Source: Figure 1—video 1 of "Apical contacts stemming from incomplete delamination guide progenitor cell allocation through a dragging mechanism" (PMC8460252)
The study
The authors combine live imaging with mechanical and genetic manipulation in zebrafish embryos to study dorsal forerunner cells (DFCs), a small group of progenitors of the laterality organ (Kupffer's vesicle), and ask what determines how these cells behave during epiboly.

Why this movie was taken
It is part of the basic description of DFCs in an embryo with no experimental perturbation. The embryo is Tg(sox17::GFP), injected with gap43-RFP mRNA. Green is cytoplasmic GFP, in DFCs from early stages and later also in forming endodermal cells, so not every green cell is a DFC. Red is membrane-tagged RFP, in all cells. Single merged panel; each frame is a maximum projection of a confocal z-stack. Dorsal view, animal pole to the top. An arrow labels the DFCs in the first frame. The movie starts at 50% epiboly (5.3 h post-fertilisation), with a frame every 8 min; the printed clock runs from 0 to 304 min. Scale bar 100 µm.

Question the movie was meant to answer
What happens to the position and arrangement of the DFCs over time?

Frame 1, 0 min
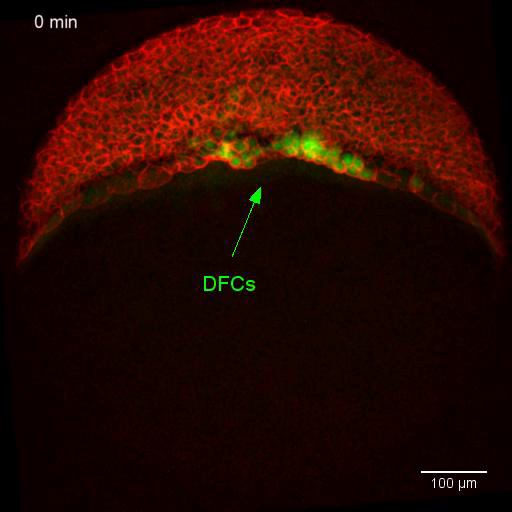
The zebrafish blastoderm sits as a cap on a large yolk cell and is about to spread over it in epiboly. Its outer epithelium, the enveloping layer (EVL), covers the deep cells that will form the embryo. From other work, the EVL margin is joined by tight junctions to the yolk syncytial layer, whose actomyosin helps pull it vegetally. DFCs arise largely from dorsal marginal EVL cells that ingress but can keep apical attachments to the surface. Unlike neighbouring deep cells, they do not involute at the margin, and they later build Kupffer's vesicle, whose ciliary flow sets left-right asymmetry. The movie asks whether these progenitors travel with the spreading margin, and whether they stay together.

At 50% epiboly, gap43-RFP outlines densely packed blastoderm cells, with larger, probably EVL, cells along the rim; the vegetal yolk is still uncovered. The sox17::GFP cells, mostly rounded, line the dorsal margin at the vegetal edge of the deep cells. They are not yet one compact group: two main clusters flank a sparse gap near the midline, and a fainter cell lies apart to one side. Position and early timing suggest most are DFCs, although GFP alone cannot exclude early endoderm, and a projection cannot show their depth or attachments.

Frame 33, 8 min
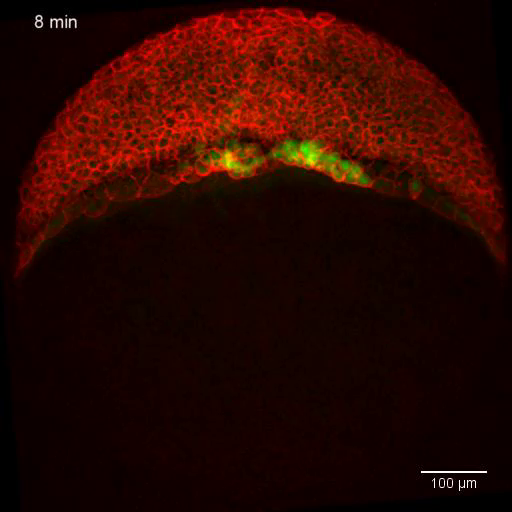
The blastoderm margin is advancing over the yolk, and the DFCs are moving vegetally with it. In 8 min the dorsal edge gains roughly 15 µm, about 2 µm/min, and the lateral margins descend too while the animal pole stays nearly fixed, so this is epiboly rather than whole-embryo drift.

Both sox17::GFP clusters shift by about the same distance as the edge and keep their places along it, as does the isolated cell to the side. This shared movement fits DFCs being towed through apical attachments to the EVL and yolk syncytial layer, but over so short a step, active crawling or carriage by the deep cells would look similar.

The two DFC bodies remain separate, but a thin GFP-positive strand now clearly spans the midline gap, probably an elongated DFC or a cell protrusion linking the groups. Cells in one cluster overlap more, which could be early compaction or just a change of depth in the projection. Travel with the margin has therefore begun before any clear gathering into one group.

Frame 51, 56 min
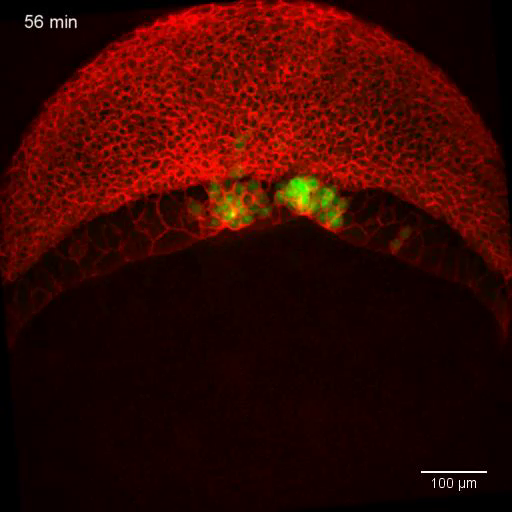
The DFCs are staying with the EVL margin while the deep cells fall behind. The dorsal EVL edge advances about 75-90 µm (roughly 1.7 µm/min) and both DFC clusters keep pace. The deep-cell edge beside them gains only about 45-50 µm, so an EVL-covered strip widens to about 80-95 µm. This weakens carriage by deep cells and favours towing through EVL/yolk attachments, although active crawling remains possible. Deep-cell epiboly is known to pause near this stage as involution starts and the shield forms; here it slows but does not visibly stop.

Each cluster also compacts: the elongated one shortens along the margin and the other rounds up, probably through DFC-DFC adhesion. The thin GFP-positive bridge between them lasts until about 32 min and is broken by 40 min, so gathering is still local. The EVL margin lags in a notch at the dorsal midline, perhaps from local drag.

The isolated cell rounds and becomes two by 48 min, most likely by division. A few faint GFP cells trail back from one cluster among the deep cells, either stray DFCs or early endoderm.

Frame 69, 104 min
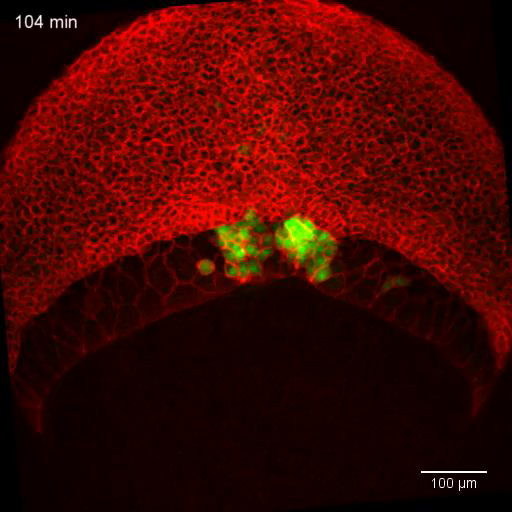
The deep cells now spread faster, and the DFC clusters stretch between them and the EVL margin. Beside the DFCs the deep-cell edge gains roughly 75 µm (about 1.6 µm/min, up from about 1), but the EVL edge still gains about 90 µm, so the EVL-covered strip widens further, to about 100-110 µm. The clusters' vegetal cells nearly keep pace with the margin while their animal-side cells trail, partly overlapping the deep-cell edge; the brighter cluster clearly lengthens along the animal-vegetal axis and narrows. That is what pulling from the front with drag behind would produce, although cell rearrangement could also contribute.

DFC cohesion is incomplete: the clusters nearly touch animally but diverge vegetally, and a cell lying just off the outer flank of one travels alongside without rejoining and rounds up, perhaps entering mitosis. A faint GFP cell trailing behind this cluster joins its rear, so it may be a DFC rather than endoderm.

The isolated pair, now one elongated patch, falls from about 25-30 to 60 µm behind the EVL edge, suggesting weakened attachment. The midline notch persists with little change, as expected if drag from the DFCs continues.

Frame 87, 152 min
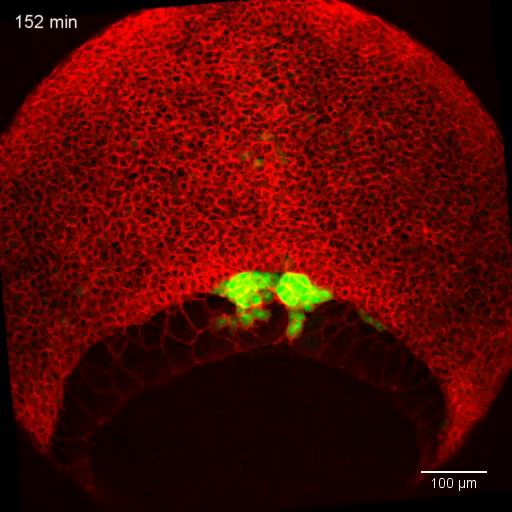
The DFCs are detaching from the EVL margin and consolidating into a compact mass at the deep-cell front. The dorsal EVL edge speeds up to about 2 µm/min, gaining roughly 95-105 µm, and the deep cells now match it, so the EVL-covered strip stops widening. Most DFCs now travel with the deep cells: the vegetal cells of one cluster, nearly at the margin before, end some 35 µm behind it, while the other keeps only a narrow stalk reaching to about 20 µm from it. This fits progressive loss of apical attachments, with a few cells still tethered and DFC-DFC adhesion retaining the rest.

The two cluster bodies round up and come into contact on their animal side, though they still diverge vegetally. The separated flank cell was entering mitosis: it divides by 120 min, and its daughters rejoin the cluster's flank and vegetal cells.

The outlying pair slips further back until the deep-cell edge overtakes it. Several faint GFP cells near the midline stay far behind, so they are probably endoderm. The margin's midline notch becomes shallower but is still visible, as expected if DFC drag is easing.

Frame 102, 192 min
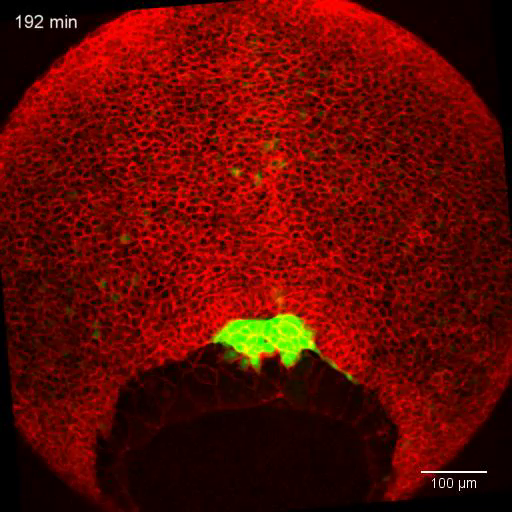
The DFCs have joined into one cohesive cluster. The two groups' contact broadens from the animal side, and the cleft between them closes to a slit by 184 min and is almost gone by 192 min. The combined cluster narrows from about 180 to 155 µm. DFC-DFC adhesion probably drives this closure, helped by the shrinking margin circumference and perhaps by deep-cell convergence.

Detachment also continues. The stalk's tip keeps about 20 µm from the EVL margin until 160 min, then falls steadily behind, to about 60 µm by 192 min, as the stalk shortens into a blunt projection. A focus of gap43-RFP membrane stays in the EVL strip near the margin, advancing with it; up to about 184 min a fine membrane thread points from the stalk toward it. It is probably a remnant of the last apical attachment, although a constricted EVL junction is possible. One neighbouring cell of the strip is faintly GFP-positive and stays there, perhaps an EVL cell that expresses sox17 without ingressing. The margin's notch is now nearly flat.

The outlying pair is not lost: it stretches into a thin strand along the deep-cell edge that reaches the cluster's flank by 192 min, probably recaptured through extensions and DFC adhesion. Scattered faint GFP cells become visible animally and on both flanks, more densely on one, probably endoderm turning on sox17.

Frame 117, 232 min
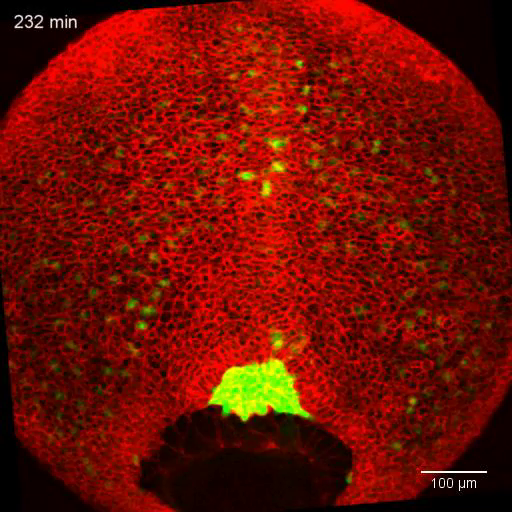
The DFCs are now one compact cluster at the deep-cell front. The last cleft seals by 200 min, and the body narrows from about 150 to 125-130 µm while deepening along the animal-vegetal axis from about 80 to 95 µm. This probably combines DFC cohesion and rearrangement with squeezing by converging neighbours, as the deep-cell opening shrinks from roughly 450 to 320 µm across.

The outlying strand is drawn in, shortening from about 70 µm to a short taper at the flank. This supports recapture through adhesion, though the closing margin may also push it inward.

Deep cells gain about 85-90 µm beside the DFCs, against about 70 µm for the EVL margin, so the EVL-covered strip narrows. The DFCs' continued advance with the deep cells therefore need not depend on EVL towing. The faintly GFP-positive EVL cell stays in the strip ahead of them.

Scattered endoderm-like cells brighten on both sides and along the midline, fitting sox17 activation and GFP accumulation. Unlike the DFCs, they remain dispersed. A GFP cell trailing just behind the cluster also brightens, beside a fainter one.

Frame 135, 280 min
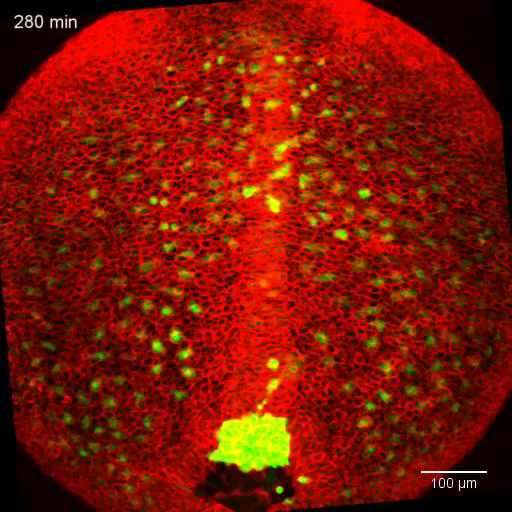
The DFCs now ride as one unit toward the closing blastopore, at the end of the forming body axis. The cluster's vegetal edge advances nearly 80 µm (about 1.6 µm/min) with the deep-cell front, while the deep-cell opening narrows from about 320 to 140 µm. The cluster's main body narrows only modestly, from about 125 to 110 µm, with little change in depth, so most compaction is already done; the old strand's taper is absorbed by about 272 min.

A small, round GFP-positive body leaves the cluster's front around 248-264 min and continues over the EVL-covered strip, ending about 30 µm ahead. It may be a still-tethered DFC or a fragment torn off by residual attachment.

Behind the cluster, a GFP cell rounds and divides by 248 min. The daughters separate, and a beaded GFP trail later connects the nearer one to the DFCs, perhaps protrusions or debris; their identity is unclear.

The axial mesoderm condenses into a sharper midline band of mediolaterally elongated cells, as convergent extension would produce. Endoderm-like cells brighten further and stay scattered, and some appear as close pairs, probably recent divisions.

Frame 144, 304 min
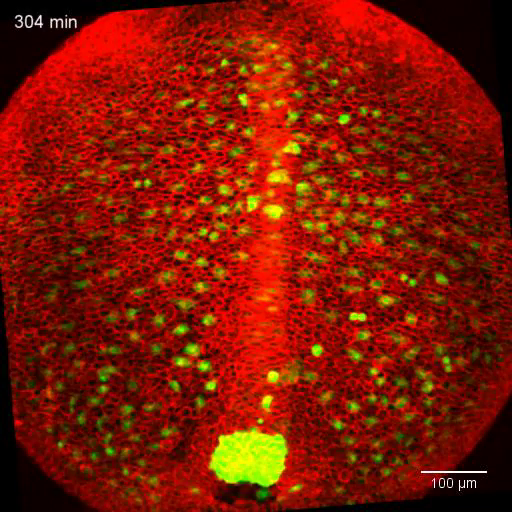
The DFCs end the movie as a single compact cluster at the nearly closed blastopore, as converging tissue shuts the last of the opening. The deep-cell opening narrows from about 140 to 90-100 µm, while the cluster advances only about 20-25 µm (roughly 1 µm/min). This slowing fits the end of epiboly, though foreshortening near the embryo's curved edge may exaggerate it. Its outline smooths as the pointed flank corner is absorbed, probably through DFC-DFC adhesion and surface tension.

The GFP-positive body ahead shifts sideways by about 25 µm at 288 min and comes to overlap the faintly GFP-positive EVL cell; by 304 min only one brighter patch is seen there, within about 15 µm of the cluster. With so little of the strip left, closeness alone does not show that the DFCs are regathering it. The two cells behind keep pace without closing the gap; the beaded trail loses most of its beads, which suggests a breaking tether.

Endoderm-like cells beside the axis shift up to 30 µm toward the midline, consistent with convergence, and one divides.

Overall, the DFCs began as two groups carried near the margin, detached from it and merged, with only minor outliers.

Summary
During epiboly the EVL and deep cells spread over the yolk. DFCs, which in other work keep apical attachments to the surface, travel with them. At 0 min the sox17::GFP cells form two clusters plus an outlier, spread over about 350 µm of the dorsal margin; a thin strand links the clusters until about 32 min. To about 56 min they keep pace with the EVL edge while the deep cells lag, as expected if towed. By 104 min the clusters stretch between the two edges. By 152 min most have fallen behind the EVL margin and travel with the deep-cell front, suggesting detachment; the last stalk drops back after about 160 min, leaving a membrane focus near the margin. The clusters touch on their animal side by about 130-150 min and are sealed by 200 min, and the outlying strand is drawn in by about 232-272 min. DFC adhesion and converging neighbours probably both contribute. By 304 min one cluster, about 110 by 90 µm, lies at the nearly closed blastopore. Scattered, probably endodermal, cells become numerous from about 180-190 min and keep brightening, while axial mesoderm narrows along the midline.

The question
The movie answers clearly that the DFCs move vegetally, roughly 450 µm in projection, and change from separate groups into one compact cluster. Frames at 0 and 56 min show two clusters staying with the EVL margin; 152 min shows most DFCs behind it with the clusters in contact; 232 and 304 min show one cluster at the deep-cell front, then at the blastopore. Almost all visible DFCs stay together, and the lateral outlier rejoins. The movie only partly shows how: projections cannot reveal apical attachments, force or fine protrusions, so towing, detachment and adhesion-driven recapture are inferences. GFP also cannot settle the identity of a few trailing cells, or of one faintly positive cell that stays in the EVL strip.

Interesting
1. The EVL margin lags in a notch beside the DFCs (56 min), which persists at 104 min and flattens as they fall behind (152-192 min). DFC attachments may drag on the margin. Confidence is moderate: in another movie of this study the margin is drawn into a peak at persisting DFC attachments, but here local yolk or EVL differences could also cause it. Ablating DFCs, or cutting single attachments and measuring how the margin relaxes, would test this.

2. An outlying pair, overtaken by deep cells, becomes a thin strand that reaches the cluster by 192 min and is absorbed. Rejoining is clear; recapture through extensions is moderately likely, since other movies of this study show edge DFCs extending long protrusions toward separated DFCs and a small cluster merging with the main one, but convergence may push the pair inward. Mosaic membrane and actin labels, laser cutting of the strand and reduced E-cadherin in DFCs would separate these.

3. A GFP cell behind the cluster divides by 248 min, and a beaded trail later links one daughter to the DFCs. They could be stray DFCs connected by a breaking tether, or endoderm. Confidence is low, although another movie of this study shows DFCs leaving the rear of the cluster for the deep cells. Photoconverting DFCs early, then tracking fate and DFC-specific markers, would show their origin.

